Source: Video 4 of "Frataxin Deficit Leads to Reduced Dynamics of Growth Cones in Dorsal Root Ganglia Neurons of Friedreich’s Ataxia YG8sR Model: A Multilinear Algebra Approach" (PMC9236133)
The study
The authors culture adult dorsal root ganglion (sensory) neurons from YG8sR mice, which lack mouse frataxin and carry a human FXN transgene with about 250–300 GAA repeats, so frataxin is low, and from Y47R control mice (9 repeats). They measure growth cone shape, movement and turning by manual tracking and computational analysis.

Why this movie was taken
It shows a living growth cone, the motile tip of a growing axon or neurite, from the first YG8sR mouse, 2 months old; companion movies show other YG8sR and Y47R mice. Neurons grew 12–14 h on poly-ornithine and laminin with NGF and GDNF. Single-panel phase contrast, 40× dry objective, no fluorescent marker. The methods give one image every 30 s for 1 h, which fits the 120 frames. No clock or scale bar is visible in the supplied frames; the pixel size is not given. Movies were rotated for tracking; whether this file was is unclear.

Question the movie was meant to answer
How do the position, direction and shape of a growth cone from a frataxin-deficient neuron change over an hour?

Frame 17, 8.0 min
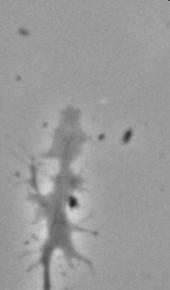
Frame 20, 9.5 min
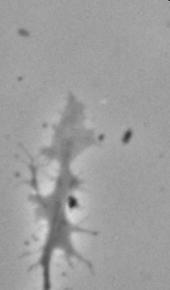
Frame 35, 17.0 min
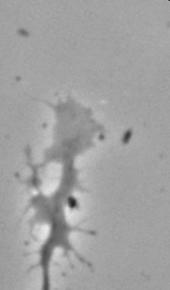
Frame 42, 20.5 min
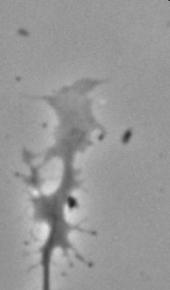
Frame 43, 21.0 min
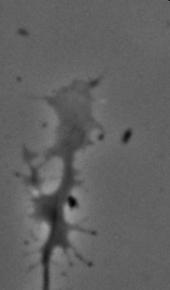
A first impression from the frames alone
A nearly disconnected arm stays motile, respreads, then rejoins the body. From about 8 to 32 min the arm's base is pinched at a phase-bright gap, and any remaining link is too thin or pale to see clearly. The arm beyond it still moves filopodia, forms a paddle near 18-21 min and spreads a rounded pad at 30-32 min. The gap then fills by 34 min and a darker axis appears by 35 min. Veil therefore spreads before the visible bulk connection returns. Inference: local actin assembly in the arm may need little bulk supply from the body, and a pinched arm may be held in reserve rather than eliminated. A thin membrane or microtubule tether probably survives, but the frames cannot show it. This is notable in a neuron expected to be energy-stressed.

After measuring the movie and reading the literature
A pinched nerve branch spreads, then refills
In one arm of one nerve growth tip, the base was pinched to a pale gap for over 20 minutes while the far part kept moving and spread twice, and after the second spread the thick connection to the body came back; whether the arm was ever truly cut off could not be tested.

What could not be tested comes first. Unlabelled phase contrast cannot show whether cytoplasm stayed continuous, whether actin drove the spreading, or where material came from. The count is one arm in one neuron.

The first reader's observation holds. The left arm of a forked growth cone starts with a solid base. The base reaches background brightness by about 8 min, is far brighter than background from about 23 to 31.5 min, and is solid again by 33.5 min. The change is smooth and is not the picture-wide flicker.

Complete disconnection is possible but not favoured. A narrow line, darker than the bright spots on both sides, joins arm and body in sampled pinch frames, 18-47 grey levels deep, against 20-45 for filopodia in the same movie. Against it: at 28-31.5 min this line is brighter than background; at frames 60-64 the other flank of the bright dot was an equally easy route; on one row the dip was about 4; and my null lay inside a single halo, so two neighbouring halos might imitate a thread. A second slender process also appears to touch the arm.

Beyond the gap the arm stays active. Its dark area doubles at 15.5-18.5 min and grows about 40% at 28-31.5 min, both while the gap is pale. The gap refilled after only the second spread, about 3 min after that spread began. Thus spreading precedes refilling once, and once it does not lead to it. In the refill the arm darkens and the body lightens, which suggests inflow, but the amounts do not balance, and in the first spread both darkened. Darkness also depends on thickness and halo.

None of five companion movies shows the full sequence. One, a Y47R control, has a milder relative: a narrow, always dark neck that later fills. Another control resorbs its losing arms; beads left by a YG8sR neurite stay as dots. Two movies were seen only in overview. Nothing links the behaviour to frataxin.

The paper's Fig. 2A shows this neuron, pinch and refill included, without comment; keyword search of the text found no description. The nearest paper opened describes actin waves that widen neurites and admit microtubules and volume; a second models sibling branches that stall while others grow. What remains new is one unlabelled example of spreading beyond a pinch.

Verdict: a real single event, a variant of known growth cone behaviour. A cytosolic dye with photobleaching, plus tubulin, would decide it.

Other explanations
1. Mostly phase halo over a wider thin sheet: about 17%. For: strong halo in a concave notch, growing as the body darkens (14653 to 33751, frames 17-62). Against: the spot is darker than background before and after while the nearby loop is still about 200-220. 2. True transient severing then fusion: about 8%. For: saddle far above background at 28-31.5 min and no darker route through it at frames 60-64. Against: a dip persists on the peak-to-peak line; the link returns in place. 3. Arm kept alive only through the contact from the main shaft: about 4%. For: contact in projection, frames 36-64. Against: continuity there is not shown and refilling is at the base. 4. Focus, flicker or splice artefact: about 1%. Frame differences are steady at 2.3-3.2 up to frame 92.

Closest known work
Nearest opened: PMC4805541 (passages read). In hippocampal neurites, actin waves widen the shaft, with more volume and more growing microtubules in and behind the wave, and EB1 comets vanish at the bottleneck. Same: spreading goes with widening and filling past a bottleneck. Differs: waves come from the soma, labelled. PMC3911915 (passages read): tubulin-competition model; one branch grows while siblings stall or retract, and stopping one branch can trigger its siblings. Same: unequal sibling arms. Differs: no pinch or veil spread. PMC3705140 (opening only): collapse can end in a controlled halt. Left as new: one unlabelled example in which spreading begins beyond a pale pinch before it refills. Classic work on motile isolated growth cones is a lead from memory, not retrieved and not tested; it would reduce the novelty further.

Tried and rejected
First minimax-path script failed (it stopped with an error when the route reached the edge of the box) and was replaced by a two-peak saddle probe and a restricted path; the restricted path still slipped left of the dot at frames 60-64. Fixed speck of dirt as the bright dot: local excess at (37,191) -2.2 and -0.6 before the pinch, 7-10 after refilling, so not a pre-existing speck; the residual pale spot is unexplained. Frataxin or energy stress: not supported, one event in one cell, milder relative in a control. 'Held in reserve': not testable; the arm only survives to the end. 'Little bulk supply needed': not testable in phase contrast. Darkness as mass: trend only. My first draft gave the thread and the distal-spread reading more weight than the counter-measurements allow; both were lowered.

